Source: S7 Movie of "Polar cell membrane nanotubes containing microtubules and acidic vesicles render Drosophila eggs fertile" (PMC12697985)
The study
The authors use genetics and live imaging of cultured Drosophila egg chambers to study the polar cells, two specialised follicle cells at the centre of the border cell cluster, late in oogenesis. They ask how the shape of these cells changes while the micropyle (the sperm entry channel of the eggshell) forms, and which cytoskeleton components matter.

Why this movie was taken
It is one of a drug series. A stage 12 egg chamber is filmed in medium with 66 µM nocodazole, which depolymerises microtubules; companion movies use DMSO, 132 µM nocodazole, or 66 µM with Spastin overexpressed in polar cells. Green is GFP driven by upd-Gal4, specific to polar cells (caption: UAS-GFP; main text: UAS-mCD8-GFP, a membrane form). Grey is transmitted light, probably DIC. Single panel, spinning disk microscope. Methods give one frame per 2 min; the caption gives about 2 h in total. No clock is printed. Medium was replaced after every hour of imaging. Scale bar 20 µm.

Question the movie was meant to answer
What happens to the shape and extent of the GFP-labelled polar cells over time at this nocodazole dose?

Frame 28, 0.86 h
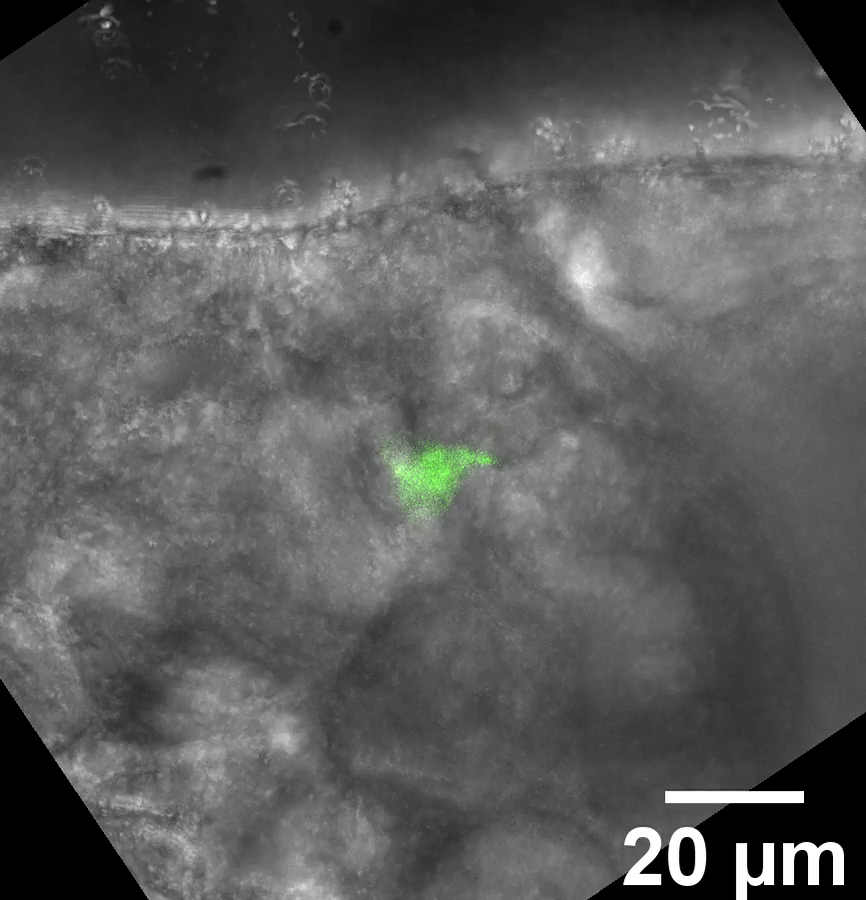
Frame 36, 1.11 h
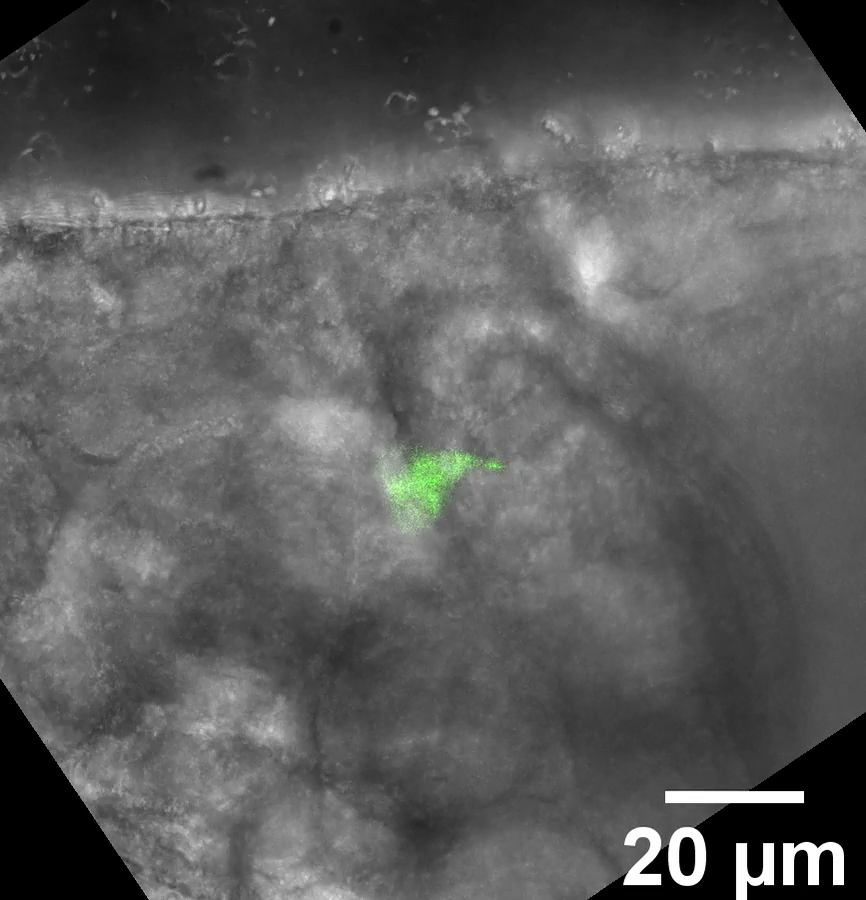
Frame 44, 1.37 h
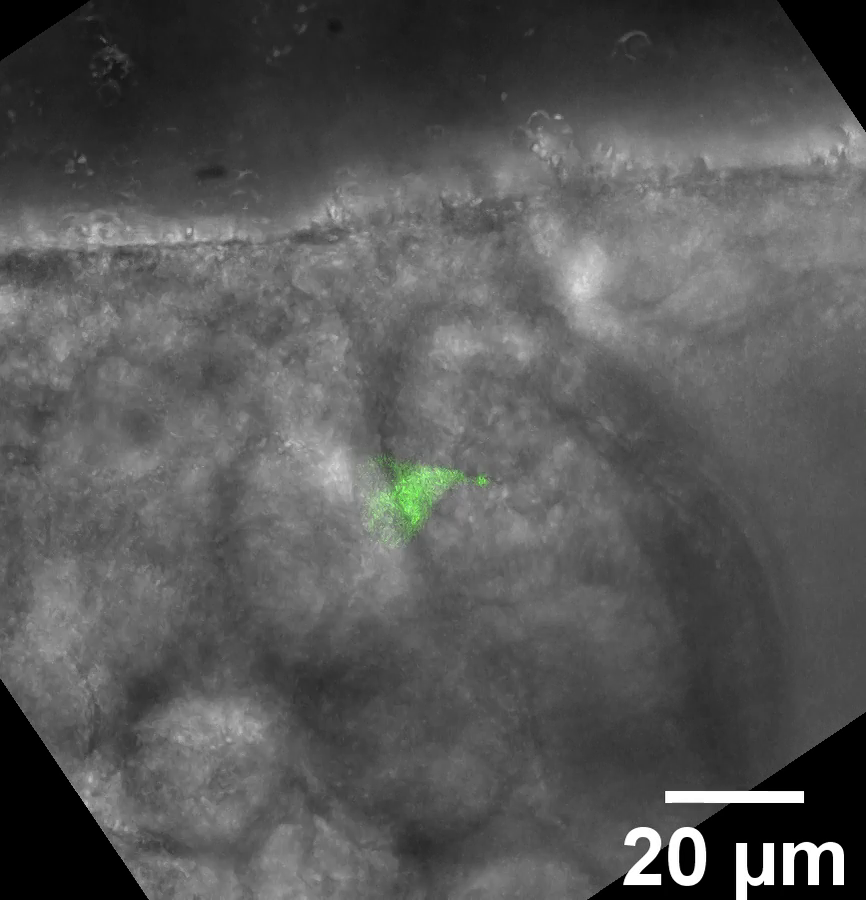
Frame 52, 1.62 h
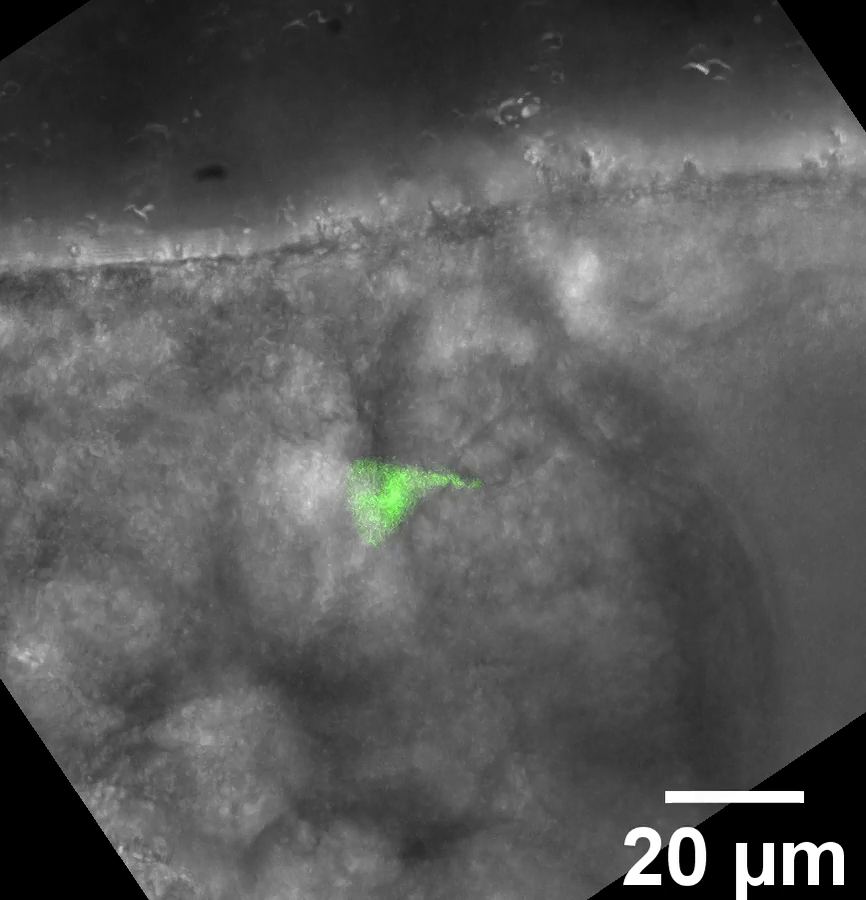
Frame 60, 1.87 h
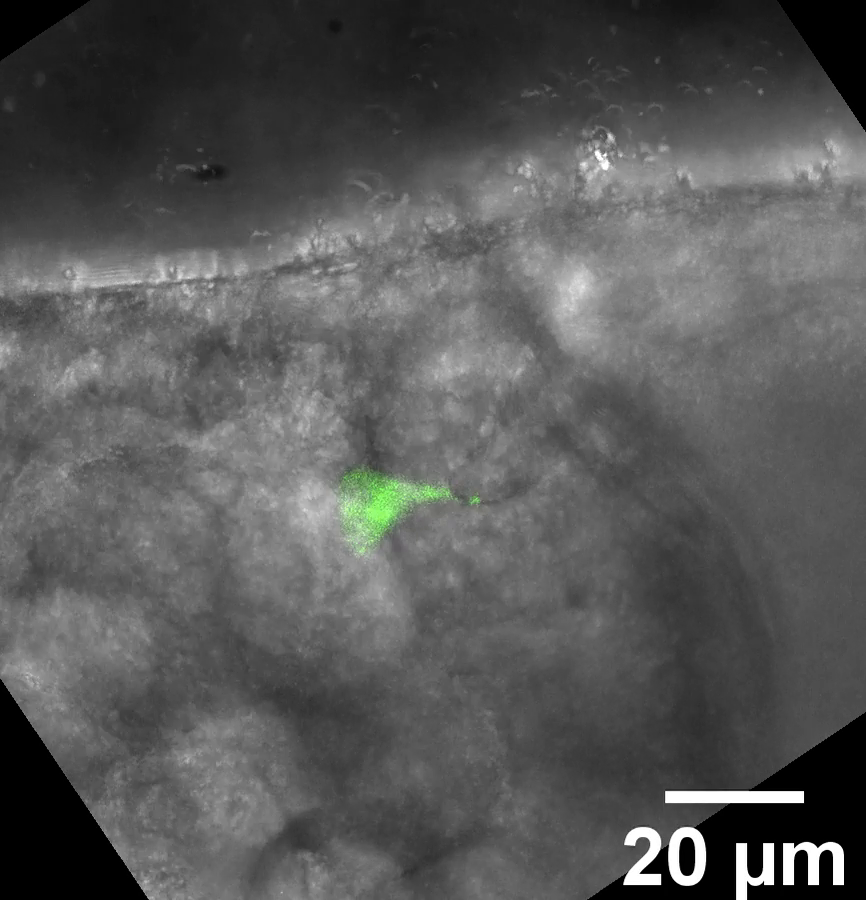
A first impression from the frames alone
The polar cell process lengthens mainly because the bodies recede while the tip holds its place. Seen: from about 0.67 h to the end, the bodies move roughly 5 µm away from the oocyte relative to a refractile follicle cell landmark, while the tip advances only about 1 µm (values from the notes). The free finger lengthens from about 2.5 µm at 0.60 h to about 9 µm. Inference: the tip may be anchored near the oocyte or eggshell, and the process drawn out like a tether as the nurse cell side withdraws. This needs less tip-directed growth, and could explain elongation in 66 µM nocodazole. Microtubules might then resist thinning or supply membrane rather than push the tip. Growth at the base would look the same.

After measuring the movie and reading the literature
Polar cell process lengthens at both ends
The finger that two fly ovary cells send toward the egg lengthens both because its tip moves forward and because the cell bodies shift back; the impression that the bodies do most of it depends on the chosen landmark in the drug-treated movie, though it does hold in one untreated movie.

What could not be tested comes first: with one 2D view per chamber, no 3D position, cut, bleached stripe or adhesion loss is available, so anchoring and tension remain untested. The test that could be run, motion against the tissue around the process, went against the headline for this movie.

The two polar cells send a finger toward the oocyte, which grows from 1.9 to 7.7 µm between frames 22 and 64. Against the reader's refractile follicle landmark the bodies retreat 5.6 µm and the tip gains 0.7 µm, so the numbers reproduce. But this landmark is peripheral, and the chamber shears. Against the oocyte's anterior arc the values are body -2.9, tip +3.4 µm (19 of 77 tracks). Against 112-190 patches of tissue just ahead of the tip, summed over three windows, they are body -1.2, tip +3.7 µm; against 7-25 patches beside the process, body -2.3, tip +2.7 µm. The bodies move forward in frames 22-36 and recede mainly in 36-50. The tip therefore contributes about half to three quarters, and it does not hold its place. A dark cleft runs on past the GFP end, as it does in the control stills of S5 Fig, so the true tip may lie further on.

The idea does better elsewhere. In untreated S2 the bodies recede in 12 of 12 comparisons, by 3.8-5.3 µm in all against tissue beside or ahead of the process, with tip +0.6 to +2.1 µm. The rear edge retreats most, so the bodies also stretch. Yet tissue behind the bodies moved forward with or beyond the rest in two of three windows, which is not a withdrawing nurse cell side. In 132 µM and DMSO consistent recession appears only in the last window, and DMSO is weak. In S9, without a process, tip and body stay within 0.5 µm of each other, but both shift up to 4 µm against tissue: small recessions alone mean little.

Best reading: lengthening at both ends, in proportions that differ between chambers. Sustained recession is seen in one of four comparison movies. The tether is not supported; contact with the micropyle is not required in zpg RNAi, though other attachments remain possible.

The paper plots length only (Figs 3K, 4E, S5C). Retrograde extension is established in zebrafish axons (PMC5561127) and worm dendrites (PMC6400498). What is left as new is a body-led lengthening in one untreated egg chamber, worth checking in 3D.

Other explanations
1. Anchored tip, process drawn out as the nurse cell side withdraws (about 7%). Against: the main-movie tip advances 2.7-3.7 µm through local tissue; in S2 tissue behind the bodies moved the same way as or further than tissue ahead in 60-80 (+5.1 against +3.0 µm) and about the same in 100-121 (+0.6, +0.7), so it did not withdraw. Partly for it: +2.8 against +3.5 µm in S2 80-100. The zpg RNAi data show that micropyle contact is not required, but not that the tip is free. Needed and not possible here: laser cut, photobleached stripe, E-cadherin reduction.
2. Projection, shear, tilt or focus producing most of the apparent recession in the main movie (about 20%). For: landmark-dependent shares, and S9 shows body shifts of -0.7 to +4.1 µm against tissue with no process, so recession of 1-2 µm alone is within this background. Against: S9 tip and body stay together within 0.5 µm, while tip and body separate in the main movie and S2. Needs 3D stacks, not available.
3. Tip advance with still bodies (about 8%). For: main-movie window 22-36, and tip share 54-76%. Against: S2.

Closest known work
Nearest: PMC5561127 (opened), zebrafish olfactory placode axons: cell bodies move away from tips attached to the brain; lateral movement is not microtubule dependent by colcemid. Same: a process lengthening as bodies leave the tip. Different: attachment imaged and forces tested there; neurons.
PMC6400498 (opened), worm amphid dendrites: tips attached to epidermis, bodies then move away. Same geometry; adhesion genes identified; neurons.
PMC12697985 (source, opened): same cells, length only.
Left as new: the split of polar cell process lengthening into tip and body parts, with body recession dominating in one untreated movie (S2). Searches 22-24, 36, 37 found no report of it; those searches match titles and abstracts only.

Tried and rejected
My first draft said the bodies recede against every landmark set and slip against neighbours in the main movie; a check contradicts this (body forward in 22-36), so it is withdrawn. It also said S2's tip travels with the tissue throughout; in 60-80 the tip lags tissue behind and beside the body by 2.2-2.4 µm. Its S9 control used 7 landmarks; a check uses more and shows large common shifts. DMSO: 22-45 has body +0.4 to +2.6 (against recession), 45-72 only -0.5 to -0.6, with n = 2-16 patches; 91-112 body -1.7 to -5.7 but tip +1.8 to -2.2 depending on reference. 132 µM: 36-49 shows body -0.3 to +0.8; 49-62 body -0.8 to -2.2, tip +1.0 to +2.4. Checks gave no numbers; redone per movie. Finger length by opening fails for thick processes. Patches on the static scale bar were disregarded. The 3-frame means in checks drop part of each window, so their sums are slightly below end-to-end values.

